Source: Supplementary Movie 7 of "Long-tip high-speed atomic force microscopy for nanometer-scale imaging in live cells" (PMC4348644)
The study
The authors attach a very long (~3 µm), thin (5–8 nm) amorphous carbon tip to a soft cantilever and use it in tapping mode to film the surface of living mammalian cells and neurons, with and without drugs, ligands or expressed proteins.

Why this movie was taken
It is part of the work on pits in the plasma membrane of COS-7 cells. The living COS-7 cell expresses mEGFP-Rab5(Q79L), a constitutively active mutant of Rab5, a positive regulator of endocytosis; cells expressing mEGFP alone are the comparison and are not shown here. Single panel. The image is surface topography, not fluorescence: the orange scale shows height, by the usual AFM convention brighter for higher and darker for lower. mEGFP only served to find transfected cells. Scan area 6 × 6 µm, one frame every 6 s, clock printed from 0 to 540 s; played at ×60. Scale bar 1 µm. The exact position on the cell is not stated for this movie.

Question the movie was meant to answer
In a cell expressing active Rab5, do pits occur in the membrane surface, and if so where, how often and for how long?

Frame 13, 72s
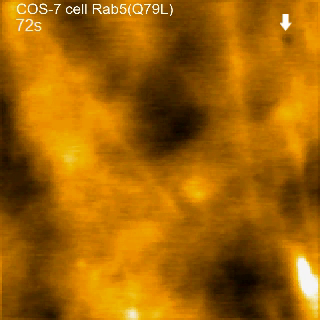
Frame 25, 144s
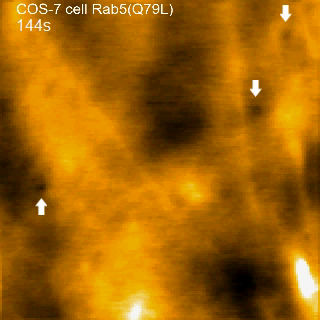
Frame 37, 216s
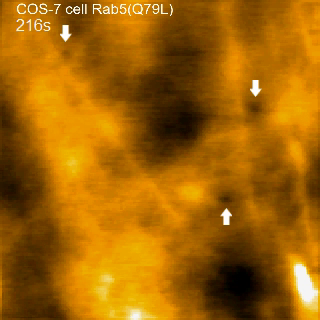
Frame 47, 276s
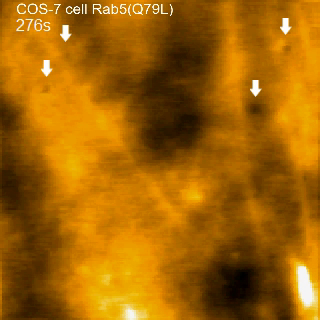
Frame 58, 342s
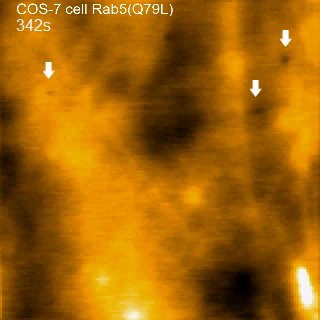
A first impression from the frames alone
Pit sites reopen about once a minute; the far-ridge zone is close to clock-like. Seen: the far-ridge zone opens near 12, 72, 138, 198, 264, 324, 390 and 474 s, so six successive intervals are 60-66 s before one of about 84 s. The upper-band site (intervals about 42-72 s) and the lower-band zone (about 42-84 s) are looser, with a similar mean. Established: clathrin-coated pits can reopen at nearly the same place, and cortical actin, Rho-family GTPases and clathrin-linked regulators oscillate with periods of tens of seconds to minutes in some other cells. Inference: each zone may have a refractory or oscillating module, such as actin assembly or phosphoinositide turnover, that sets when the next pit can open, rather than pits starting at random. The background does not mention periodic pitting.

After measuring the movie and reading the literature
Membrane pit sites reload about once a minute
In one living monkey kidney cell, small pits in the surface membrane reopened at a few places roughly every minute, rarely sooner than about 40 seconds, most simply because each new pit takes about that long to build.

Two limits first. This is one cell, and no marker, fixed-cell film or second Rab5(Q79L) cell exists in these movies, so the cause is untested. And the evidence for a clock, as distinct from a recovery time, depends on the detection threshold.

What is seen: pits return to the same few zones. Of 41 arrowed episodes, 30 fall at six sites, giving 24 intervals of 62 +/- 13 s, between 42 and 84 s. The far-ridge zone opens eight times, 60-84 s apart. With the arrows masked, its eight openings are recovered at threshold 25 with no extras; lower thresholds add spurious runs. A wholly blind search at threshold 25 matches 29 of 41 arrow episodes with one unmatched event, and finds the same mean interval, 62-64 s.

What the tests allow: random openings with up to 18 s of silence are rejected at every blind threshold. With 36-42 s the result is mixed: rejected at threshold 25, mostly not at 20 or 30, and by arrows it depends on the grouping radius. Far-ridge closures are less even than openings, the lower zone has no 60 s autocorrelation peak, and three sites fall silent mid-film. So a long refractory time is supported; an oscillator is not shown.

Sites are out of phase, and frame-wide noise has no 60 s rhythm, which speaks against the instrument and a cell-wide wave. A 60 s peak in pooled onsets (p = 0.029) could come from within-site regularity.

The simplest biology, inferred, is serial pit building at hotspots. In COS-7, invagination begins about 30 s after clathrin starts assembling, and pits can reopen nearby after 10-70 s. In fibroblasts, coat proteins peak about 40 s after scission, read as a characteristic maturation time. Far pits lie up to 0.47 um apart, so neighbouring pits may share that zone.

Dependence on Rab5 is not shown. One mEGFP site in the supplement has five pits 40-60 s apart, others 60-310 s; in the control movie one site repeats at 66, 36 and 66 s, others more slowly.

The source paper says pits cycle on the same area and plots these traces in Supplementary Fig. 4b, where two of the four repeating sites look less regular. I found no interval analysis in the parts read. The finding is real, already visible in the supplement, and a longer example of known hotspot reuse (nearest: PMC5953504).

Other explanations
1. Random openings after a plain dead time of roughly 36-54 s: about 17%. For: not rejected at 42 s at blind thresholds 20 and 30 (p 0.07-0.59), by arrows at 15 px (p 0.26), or in the far zone at 54 s. Against: rejected at blind threshold 25 and by arrows at 20-30 px (p 0.005-0.04). It overlaps with the best explanation, since a rebuild time is a dead time.

2. Local cortical oscillator (actin, F-BAR, phosphoinositide): about 10%. For: the low CV at threshold 25. Against: regularity beyond a dead time depends on threshold, several sites stop mid-film, sites are not synchronised (all pairs p >= 0.28), 7 intervals cannot show phase memory.

3. Instrument rhythm: about 3%. For: pooled onsets show a 60 s peak (p = 0.029), which within-site regularity could give. Against: sites out of phase; frame median, row jumps and pixel noise have no 60 s autocorrelation; arrow-free zones lack the peak. No fixed-cell film.

4. One persistent pit narrowing and widening: about 5%. Against in the far zone: position shifts. Possible at the upper site (28-40 nm SD).

5. A cap blocking reopening: at most single cycles; one far-ridge cycle is marked with a cap in Supplementary Fig. 4b.

6. Arrow or site selection: inflates the far-zone p value, but blind clustering still gives mean intervals of 60-72 s.

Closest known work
Nearest: PMC5953504 (opened). HS-AFM with clathrin fluorescence in COS-7: pits reopen after 30 +/- 24 s (10-70 s, n = 8), 52 +/- 31 nm away, discussed as hotspots. Same cell type, method and reopening. Left as new: chains of six to eight openings at single sites with an interval distribution tested against random openings.

PMC3062526 (opened): several coat proteins peak about 40 s after non-terminal scission, 'suggesting a characteristic time course of CCS maturation between successive scission events'. Same recharge idea; averaged fluorescence in fibroblasts, no single-site interval statistics in the passages read.

PMC3298691 (Nunez 2011; tried, not available): known only through PMC5953504, which cites hotspots about 400 nm wide producing pits in sequence.

PMC5762918 (opened): rhythmic travelling F-BAR and actin waves in immune cells; no pits.

PMC10393992 (opened): searched terms found nothing on repeated pits. PMC2731173: abstract only.

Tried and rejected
Clock claim: regularity beyond a 36-42 s dead time holds at blind threshold 25 but not reliably at 20 or 30. Threshold 20 adds 13 unmatched blind events and threshold 30 misses 18 of 41 arrow episodes, so both blur the intervals, but 25 was not chosen independently of the arrows. Cell-wide synchrony: all site pairs p >= 0.28. Global 60 s peak, p = 0.029: not claimed. Instrument rhythm: no 60 s signal in frame statistics. Control and washout: blind detection gave 124 and 238 events, mostly not arrowed, so regularity was not tested. Phase correlation for drift was unreliable late in the film; landmarks used. Middle and left sites: too few intervals alone.

